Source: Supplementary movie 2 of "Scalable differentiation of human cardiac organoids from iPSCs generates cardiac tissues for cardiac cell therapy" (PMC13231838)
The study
The authors differentiate human induced pluripotent stem cells (hiPSCs) into cardiac organoids, either in 96-well plates or in a stirred suspension bioreactor, and characterise them as possible material for cell therapy after myocardial infarction.

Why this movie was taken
It documents organoids from the bioreactor version of the protocol at day 7 of differentiation. Floating aggregates of hiPSCs were treated with CHIR99021 (Wnt activation) for 24 h on day 0, with the Wnt inhibitors IWP2 and XAV939 plus VEGF, bFGF and 8-bromo-cAMP from day 2, and with VEGF and bFGF from day 4; maturation medium starts on day 7. The main line is NP0040-8; the line in this movie is not stated. Single panel, greyscale transmitted light, no fluorescent marker; the round objects are the organoids. No drug or stimulus is mentioned for this recording. Scale bar 100 µm. No clock is printed, and frame interval and playback speed are not given.

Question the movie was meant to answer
What do bioreactor-made organoids look like at day 7, and what, if anything, do they do over the recording?

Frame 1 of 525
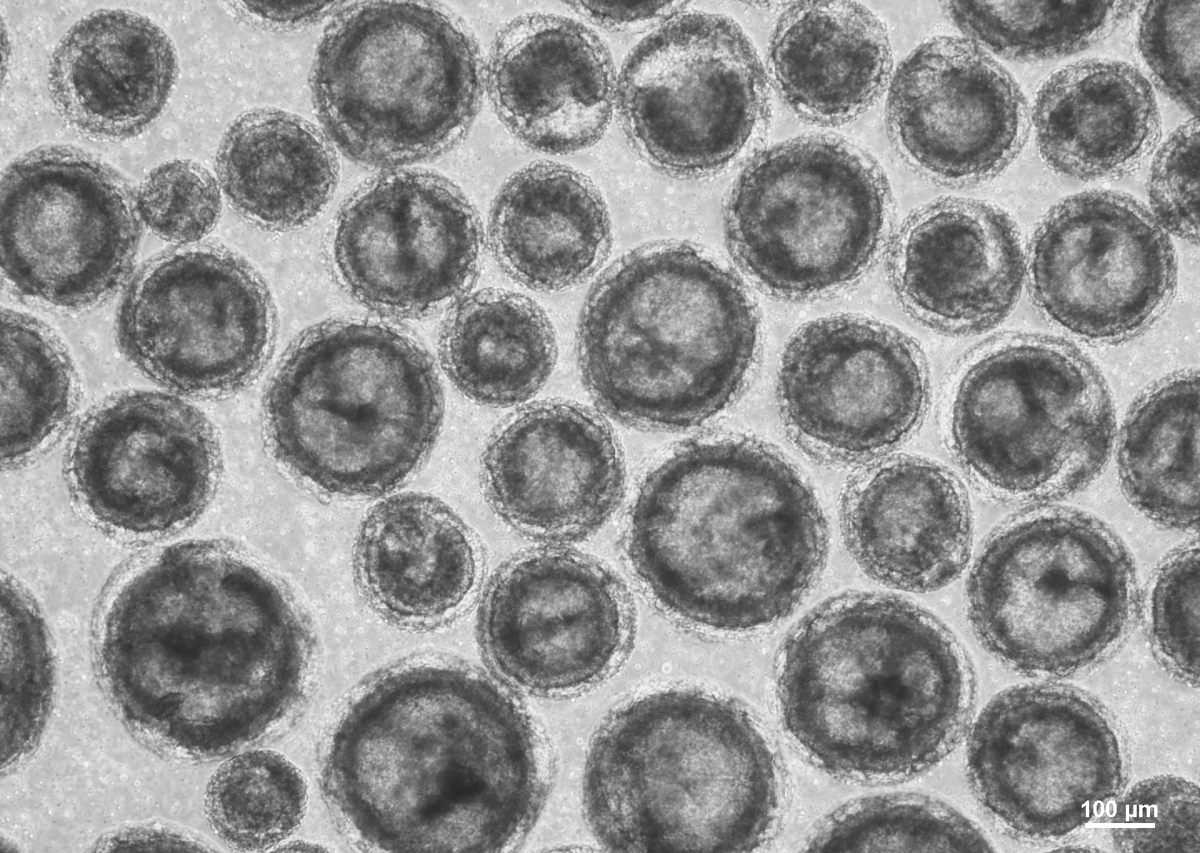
These aggregates began as floating clumps of hiPSCs. In cardiac differentiation generally, a Wnt pulse pushes pluripotent cells into mesoderm, and later Wnt inhibition steers that mesoderm toward cardiomyocytes, while VEGF and bFGF favour endothelial and other supporting lineages. By about day 7, young cardiomyocytes in such cultures are often assembling sarcomeres and coupling electrically. Spontaneous depolarisation lets calcium in, myosin pulls on actin, and gap junctions spread the beat. The recording can test whether these organoids have reached that point, and whether they contract as whole units or only in patches.

At day 7 the organoids are separate, nearly spherical and roughly 120 to 300 µm across, so aggregation in stirred suspension has given compact but unequal bodies. Most have a loose, translucent outer layer of rounded cells around a dense ring of tissue. A solid ball should look darkest through its middle, so the paler interiors suggest a cavity or a sparsely filled core, crossed in several organoids by dense ridges that are probably infolded or bridging tissue. Some smaller ones have an off-centre dense mass instead, so internal organisation varies. Without markers, the identity of each layer is a guess, and one still frame cannot show beating.

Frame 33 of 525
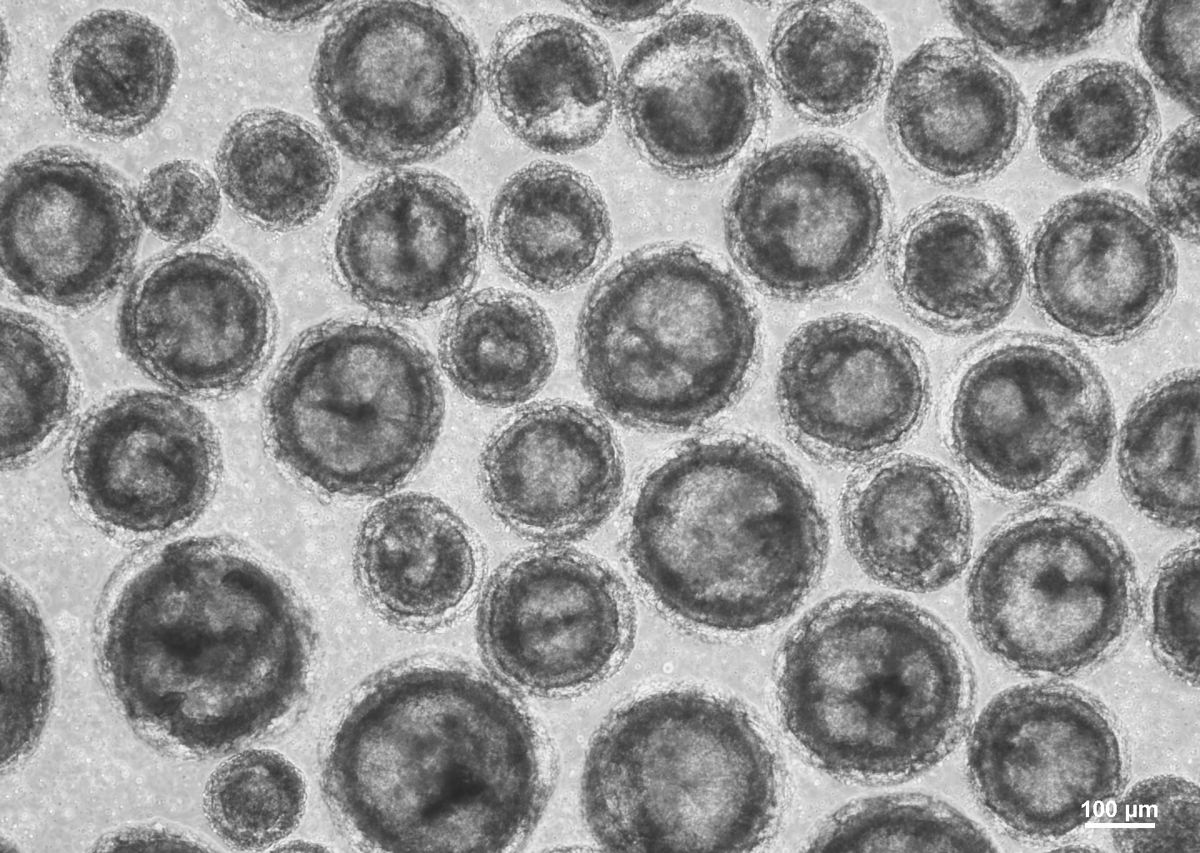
Several organoids are already contracting, so this tissue generates force at day 7. The clearest is the large pale-centred organoid at the lower edge. From about frame 16 its wall thickens inward, the fine lines crossing its interior blur, and the body slides a few micrometres sideways, staying displaced until nearly frame 33. In a ring-shaped organoid just above the central one, opposite parts of the inner wall draw toward the middle by up to about 5 µm between frames 20 and 32, while its outer border moves less. Walls closing in from opposite sides suit cardiomyocytes shortening around a soft or hollow core, and are hard to get from rocking. In a stirred hiPSC culture from other work, contraction was first seen at day 5 (PMC11251028), so beating here is plausible.

The large organoid beside the widest gap does two things at once. It drifts about 6 µm toward its neighbours above, and from about frame 17 its wall tightens inward slightly, with local shifts of up to 2 µm, before it begins to ease. At least ten organoids reach the peak of a contraction here, at different moments, as expected for separate bodies without shared gap junctions. One cycle cannot yet show rhythm.

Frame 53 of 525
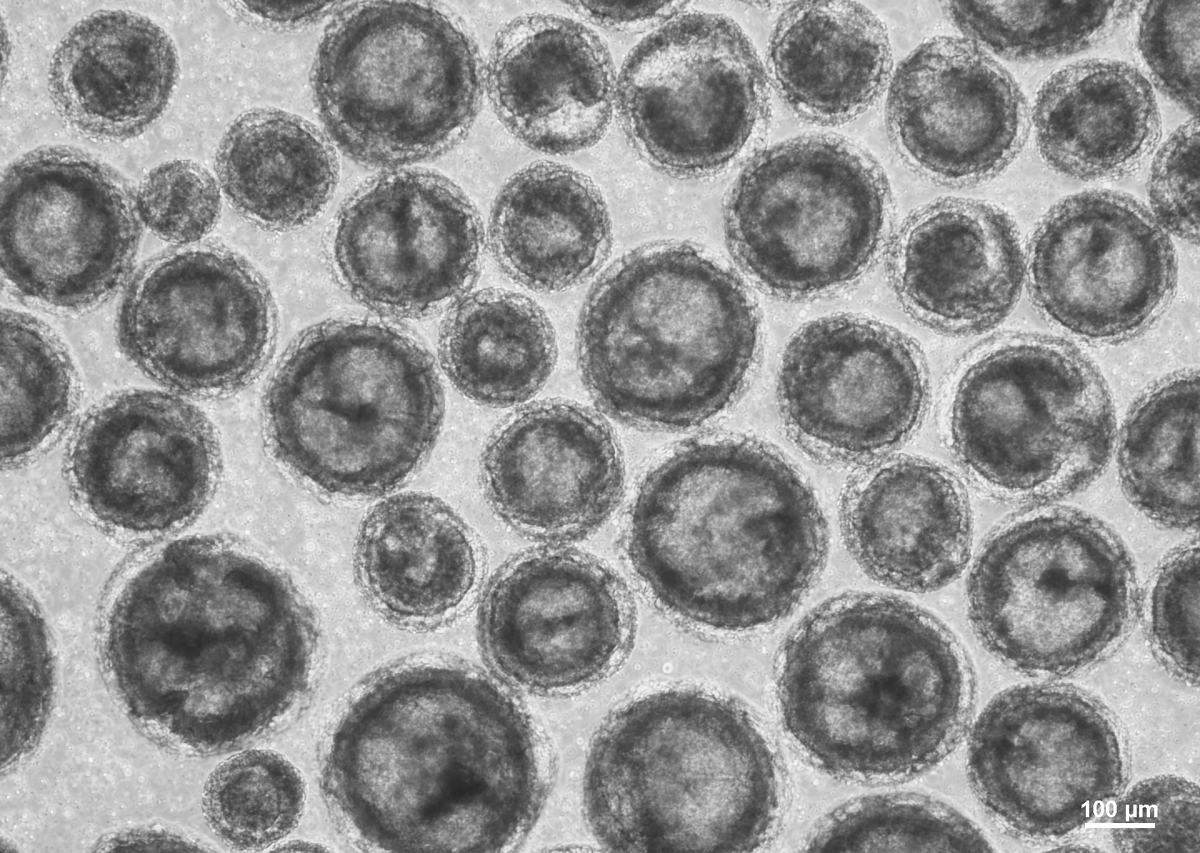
Contractions now appear in organoid after organoid, each at its own moment. The pale-centred organoid at the lower edge relaxes by about frame 38, its body sliding back and its interior lines sharpening. The large central organoid tightens between about 33 and 47, one side of its wall moving inward by up to 4 µm, and a thick-walled organoid beyond it closes its inner wall by about 1 µm on average, 5 µm at most, by frame 41. Its outer border moves only half as far. In a thick shell around a soft core, shortening muscle would displace the inner face most, which is why the outlines hardly change. At least 17 organoids pass a contraction peak in this short stretch.

The large organoid beside the widest gap eases outward at about 31 to 38, completing the tightening that began near frame 17; calcium removal would let myosin release actin, and stretched tissue would recoil. Its whole body meanwhile keeps drifting, by about 5 µm, so its changing folds mix a beat with slow movement or roll. The staggered timing across neighbours argues against a shared jolt of the dish or the focus.

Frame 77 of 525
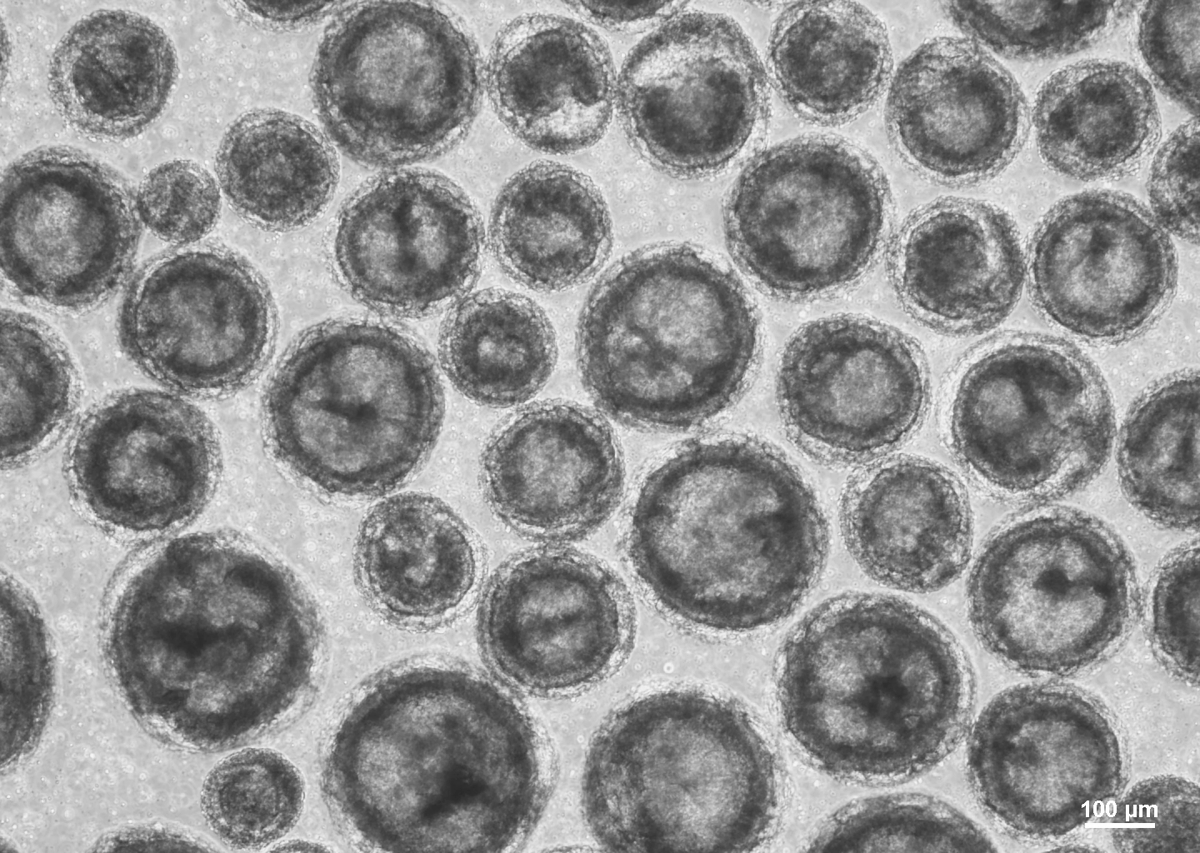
The large organoid beside the widest gap probably begins a second contraction late in this interval. It rounds slightly until about frame 68, then its wall draws inward by a fraction of a micrometre on average, and up to 2 µm locally, as it did near frame 17. The outward move of its upper and far walls is mainly drift: its centre travels about 6 µm toward the neighbours above, while the mean diameter grows by less than 1 µm.

The pale-centred organoid at the lower edge contracts again from about 56. Its inner wall moves by 8 to 12 µm in places, the body slides 2 to 3 µm, and it is still displaced at about 72. That comes roughly 40 frames after its first beat began, the first sign of a repeat. A smaller organoid next to the central one peaks near 63, sliding about 2 µm as part of its wall moves by up to 8 µm.

Two beats in the same body point to young cardiomyocytes that depolarise spontaneously, let calcium in and then recover. Without a calcium or voltage marker that chain is inferred from movement alone.

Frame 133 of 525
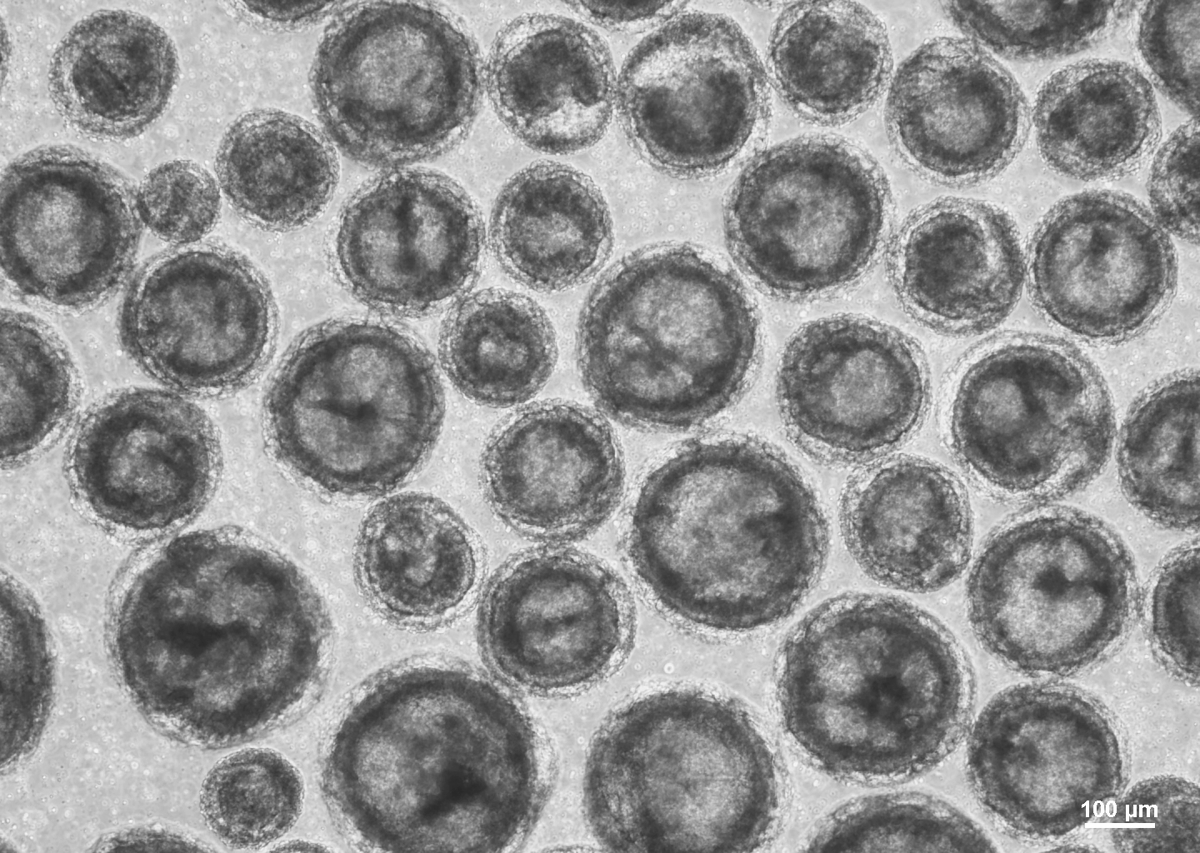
Beating is now general: every organoid with a readable regular trace, 26 of the 34 followed, reaches a contraction peak within this interval. The peaks are staggered and the spacings differ. The pale-centred organoid at the lower edge contracts again from about frame 100, roughly 44 frames after its last start; the central organoid peaks near 100, about 53 frames after its last; a small organoid to one side of the centre peaks near 90 and 129, so it is faster. Separate pacing groups would behave like this, because gap junctions couple cells within an organoid but not across the medium between organoids.

The large organoid beside the widest gap relaxes from its second contraction at about 84 to 94, and starts a third near 129. That makes starts near 17, 69 and 129, a slow beat of about 55 frames. Superimposed on it, the body drifts another 11 µm and widens by about 2 µm. Neighbours above it creep the same way by a micrometre or so, so settling, gentle flow or pushing could all contribute. The dense central ridge persists through these beats and is probably a lasting fold or bridge rather than a crease made by each contraction.

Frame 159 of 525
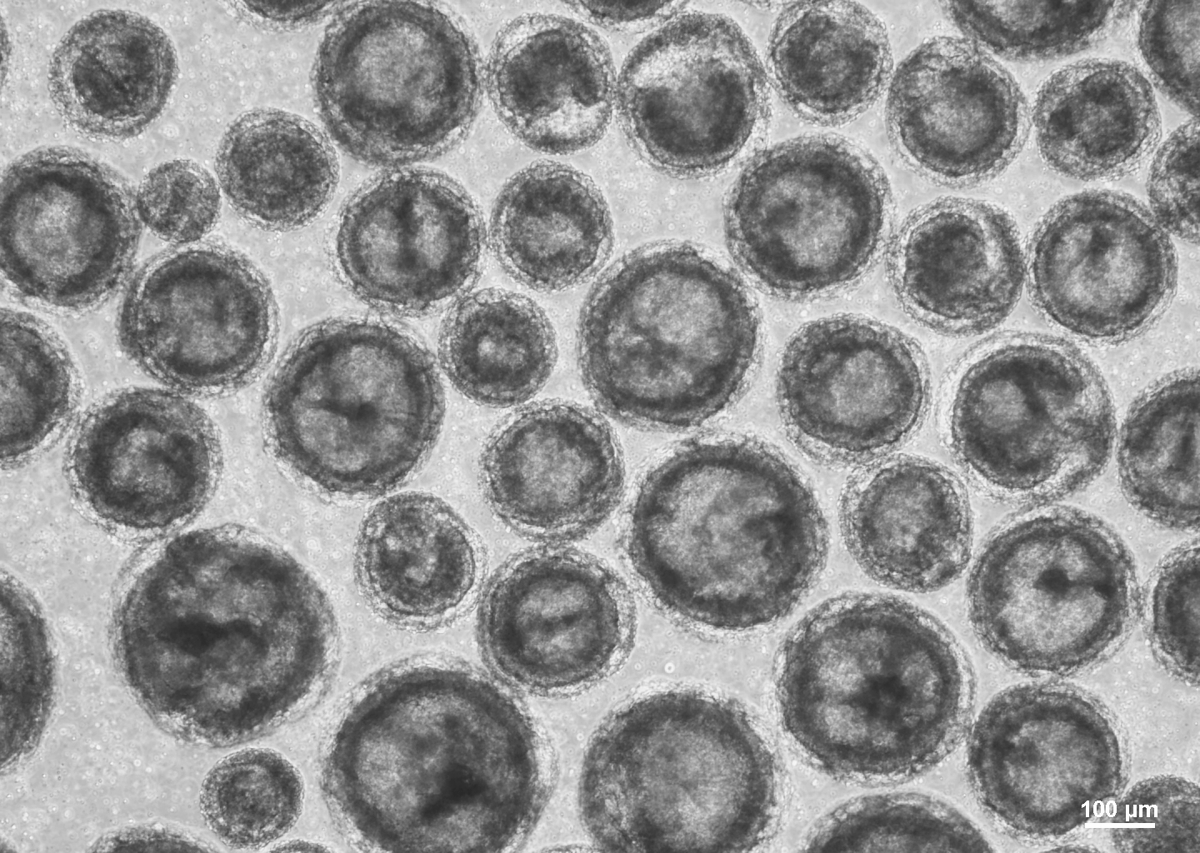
The large organoid beside the widest gap completes a third beat, tightening until about frame 138 and easing outward by about 152. Its slow change continues underneath: the body moves almost 7 µm, mostly sideways, its mean diameter grows by under 2 µm, and it turns slightly. The ridge's blunt end becomes a clearer arm arching over a pale pocket. Because this change outlasts the beat and comes with turning, a roll that shows the fold from a new side explains it better than one long relaxation.

The pale-centred organoid at the lower edge contracts from about 145 and is at its most displaced by about 159, with the interior lines blurred and the inner wall shifted by 8 to 12 µm in places. It was at rest just before, so this is another beat at the same spacing of roughly 45 frames. Elsewhere the thick-walled organoid beyond the centre peaks near 148 and the central one near 155. Each returns to its own resting shape between beats, as expected when calcium removal ends each contraction and matrix restores the shape.

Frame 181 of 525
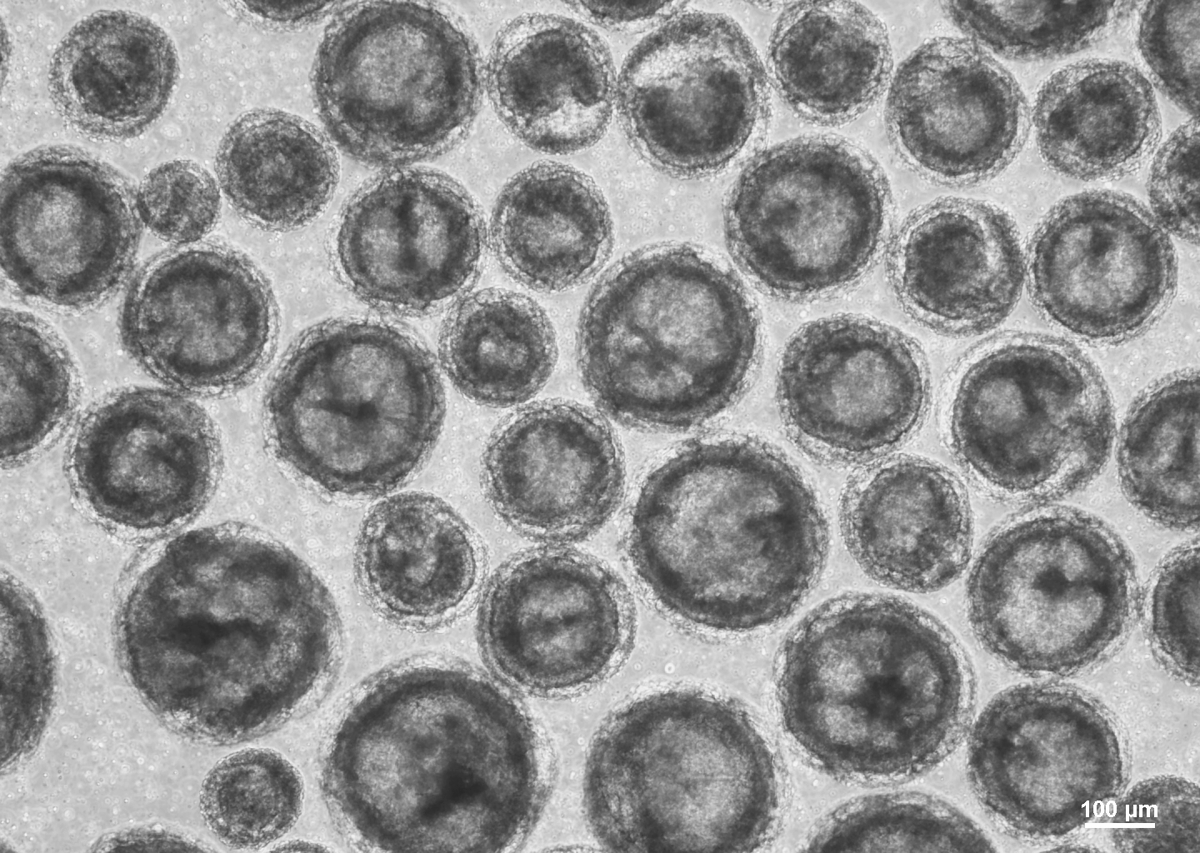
The pale-centred organoid at the lower edge relaxes: it slides back by about 3 µm and its interior lines are clear again well before frame 181, ending the beat that peaked near 159. Relaxation and rest occupy a little more than half of each cycle, as expected if a contraction is followed by calcium removal and then slow diastolic depolarisation toward the next beat.

At least 13 organoids reach a contraction peak in this short interval. A ring-shaped one near the centre peaks by 181, about 49 frames after its last, and an isolated small one at the edge of the culture peaks near 172 with a quick tug and slower return, 44 frames after its last. Neighbours differ in rate, so a common pacemaker, flow or stage movement is unlikely.

The large organoid beside the widest gap is between beats. Its body still drifts by about 6 µm and widens by about 1 µm, and the ridge loses its arched arm as its end becomes straighter. Drift and ridge change go together without a tightening phase, so here a slow roll is the better explanation.

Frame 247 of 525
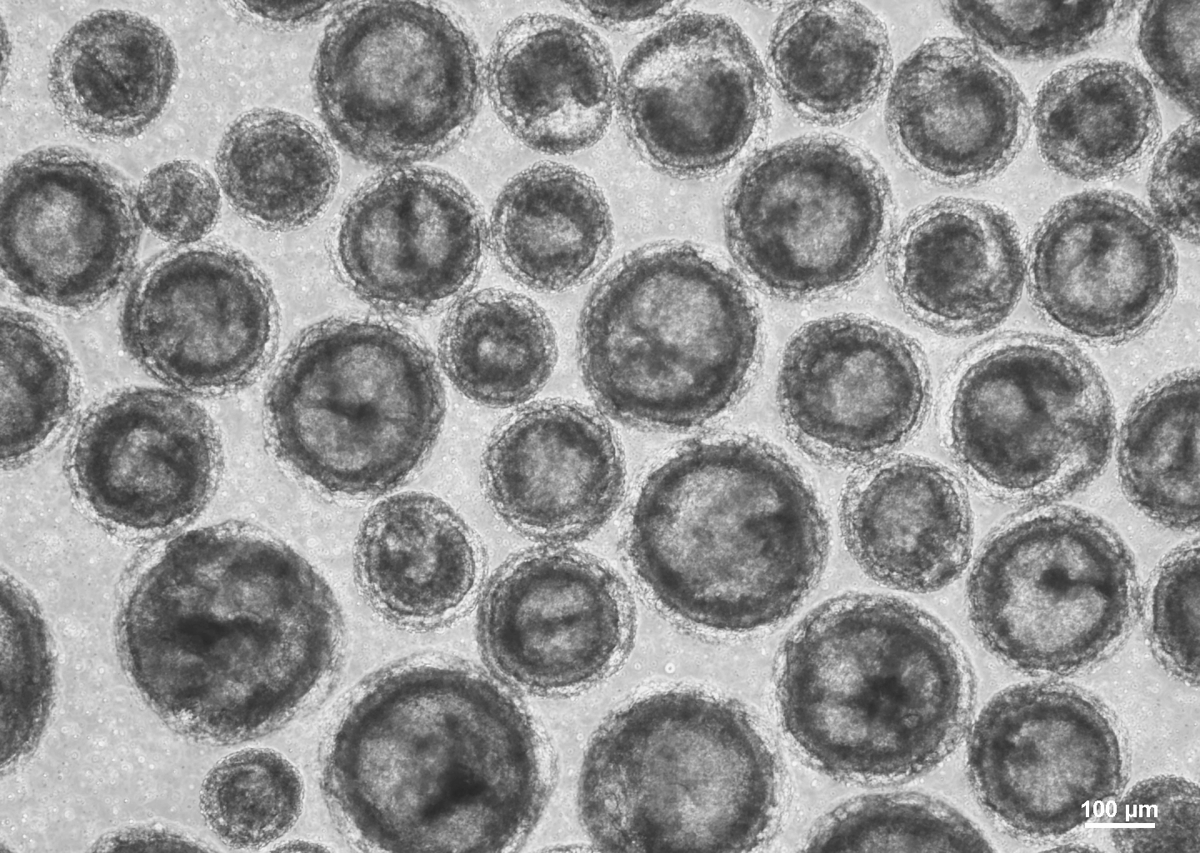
Independent rhythms continue across the culture. The pale-centred organoid at the lower edge contracts from about 190, recovers by about 213, then starts again near 235 and is displaced at 247. With starts near 16, 56, 100 and 145, its beat recurs every 45 frames or so. The central organoid peaks near 212, 57 frames after its last, while a neighbour close to it beats every 39 frames and peaks near 203 and 242. Such steady but unequal rates suit separate groups of young cardiomyocytes, each pacing itself; the rates would depend on how fast its membranes depolarise in diastole, which movement cannot show.

The large organoid beside the widest gap nearly stops drifting by about 200, having travelled some 45 to 50 µm in all. The beat that was mixed with that travel is now easier to see: it tightens from about 187, recovers by about 215, and starts again near 246. Its rate, close to 58 frames, has survived the change from drifting to resting, so the beat and the drift are probably separate processes. It now lies against its neighbour above, which may have stopped it.

